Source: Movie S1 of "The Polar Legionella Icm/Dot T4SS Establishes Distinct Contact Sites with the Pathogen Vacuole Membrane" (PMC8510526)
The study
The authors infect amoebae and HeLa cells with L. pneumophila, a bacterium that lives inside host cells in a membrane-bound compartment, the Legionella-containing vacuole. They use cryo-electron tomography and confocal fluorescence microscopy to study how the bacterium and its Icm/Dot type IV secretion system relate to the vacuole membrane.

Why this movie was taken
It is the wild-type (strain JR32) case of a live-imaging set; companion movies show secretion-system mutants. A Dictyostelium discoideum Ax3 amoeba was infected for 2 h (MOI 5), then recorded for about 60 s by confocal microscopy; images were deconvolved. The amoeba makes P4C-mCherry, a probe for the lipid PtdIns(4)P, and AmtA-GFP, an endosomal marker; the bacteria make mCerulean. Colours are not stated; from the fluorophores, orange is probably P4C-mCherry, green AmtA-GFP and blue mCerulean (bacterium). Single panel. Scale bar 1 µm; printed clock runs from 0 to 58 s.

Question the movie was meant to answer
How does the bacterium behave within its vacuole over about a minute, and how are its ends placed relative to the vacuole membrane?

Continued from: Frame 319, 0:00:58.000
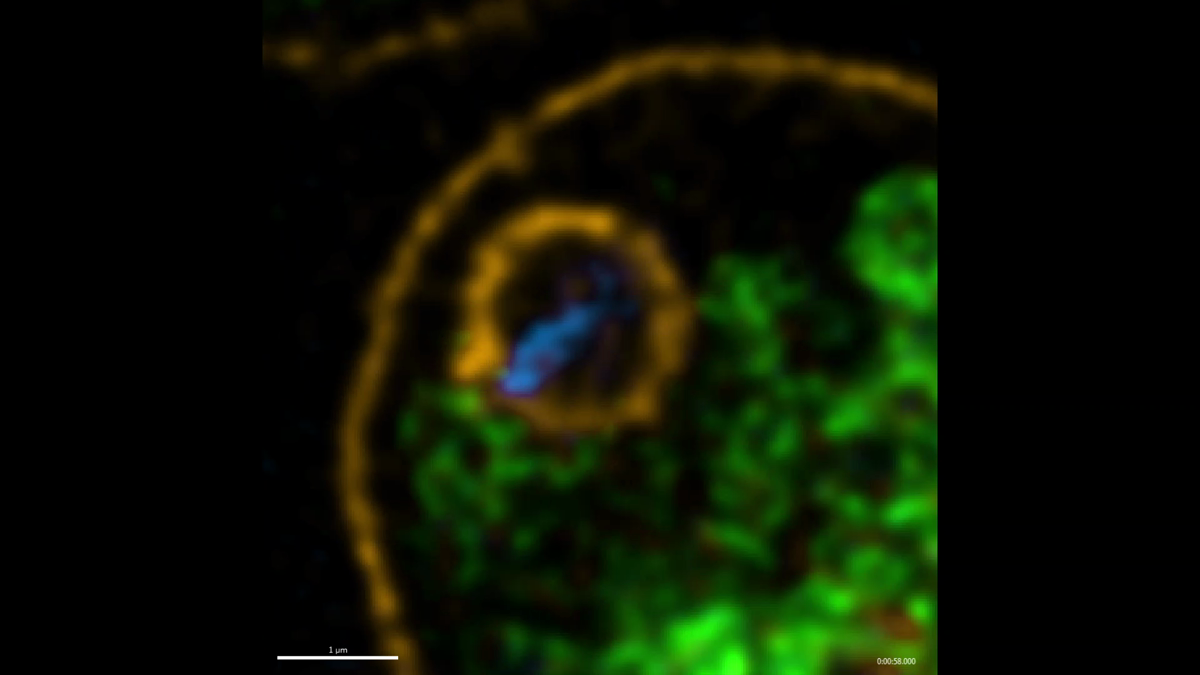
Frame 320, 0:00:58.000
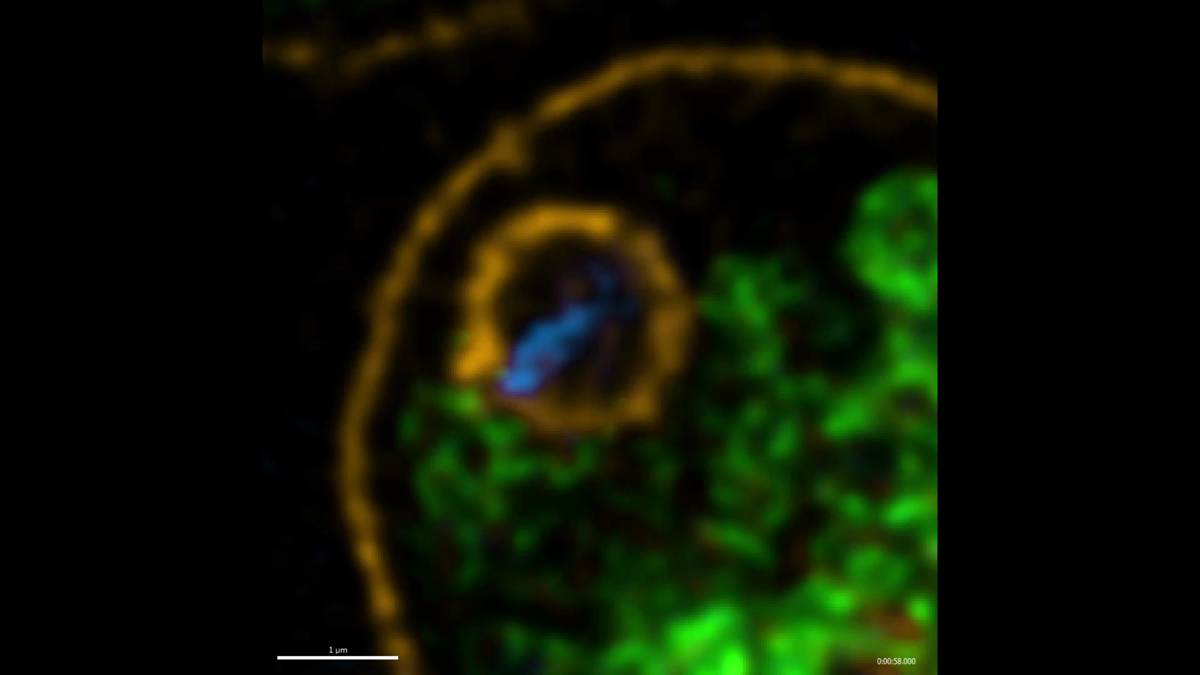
The bacterium, its vacuole and the surrounding endosomes do not change here, because the clock still reads 58 s and the same final image is repeated. Even the deep endosomes, which normally reshape within a second, are identical. No biological time has passed, so this stillness is not further evidence that the pole is anchored.

The recording therefore ends with the bacterium's endosome-rich pole at the P4C-weak break, next to the P4C swelling and a nearby AmtA-positive compartment. The opposite half is faint and its contact with the membrane remains unresolved. The vacuole keeps its P4C-rich identity without visible AmtA spread. In the last swings bacterium and membrane landmarks turned largely together, which fits polar attachment, but a snug fit is not excluded, and this movie alone cannot show whether Icm/Dot provides the hold.

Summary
The *Dictyostelium* host holds *Legionella* in a vacuole about 1.9 µm across whose membrane is rich in PtdIns(4)P and shows little AmtA, so it differs from the surrounding AmtA-positive endosomes. In other work, Icm/Dot effectors create this identity; here it is already present at 0 s and persists to 58 s. The ring widens from 1.5 to 1.9 µm over the first 4–5 s and narrows again after 48 s, probably because the imaging plane reaches and then leaves the vacuole's equator. The bacterium rocks throughout, usually by about 5° and at most nearly 40° per second, but is not seen tumbling end over end. From 3 to 24 s, and again from 47 to 57 s, the rod and landmarks on opposite sides of the membrane turn in the same direction and largely by the same angle, so the whole vacuole rolls with its bacterium. The large swing at 27–29 s comes while the rod is steeply tilted and the landmarks are lost, so independent pivoting is possible there but not shown. The rod tips out of focus at 42 s and levels by 46 s. Meanwhile the vacuole drifts back and forth, carrying the bacterium, while AmtA-positive endosomes repeatedly touch it without visible AmtA spread.

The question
The movie answers this partly. The bacterium moves mainly with its vacuole, and at least one pole usually lies at or just inside the membrane, in about nine of ten images. Both poles do so at 7–18, 22, 39, 46–48 and 55–56 s. Gaps at 4, 32–34 and 42–43 s leave contact uncertain because the rod tilts through a single focal plane. Turning as one body fits polar attachment, but the rod is nearly as long as the lumen is wide, so snug confinement would also carry it. In the companion mutant movies (ΔicmT and ΔicmK), the bacteria sit in smaller, AmtA-rich vacuoles without a clear P4C ring. They turn about twice as much per image, yet their poles are also close to the vacuole membrane. Polar proximity alone therefore does not show that Icm/Dot provides the hold, and one cell per strain, with focus changes, cannot settle whether the calmer wild-type motion does.

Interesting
1. AmtA-positive endosomes repeatedly contact the vacuole (11, 27, 39 s) without visible AmtA spread, and two sites travel with the rolling membrane. This could mean docking with restricted fusion. I am confident of close apposition and fairly confident of docking, but not of absent fusion, since little AmtA would be diluted. Fast volumetric imaging with a luminal content-mixing dye, with and without host SNARE depletion, would test it.

2. A P4C-rich swelling is present from 3 to 24 s and a similar one from 47 s, changing shape without seen detachment; by 51–58 s it lies beside a P4C-weak break at one pole. It could be a captured vesicle, as described for these vacuoles (PMC6299486), a bud or a pulled membrane domain; the break could be obliquely cut or pressed membrane, or local lipid turnover. I am moderately sure of the swelling, less of the break. A general membrane marker and correlative cryo-tomography would distinguish these.

3. The vacuole rolls and reverses within seconds while it drifts. I am fairly confident of rolling, but its cause is a guess. In other work, wild-type vacuoles in this amoeba move along microtubules with help from the effector LegG1 (PMC3777869); cytoplasmic flow is the alternative. Three-dimensional tracking with microtubule or actin inhibitors would test it.

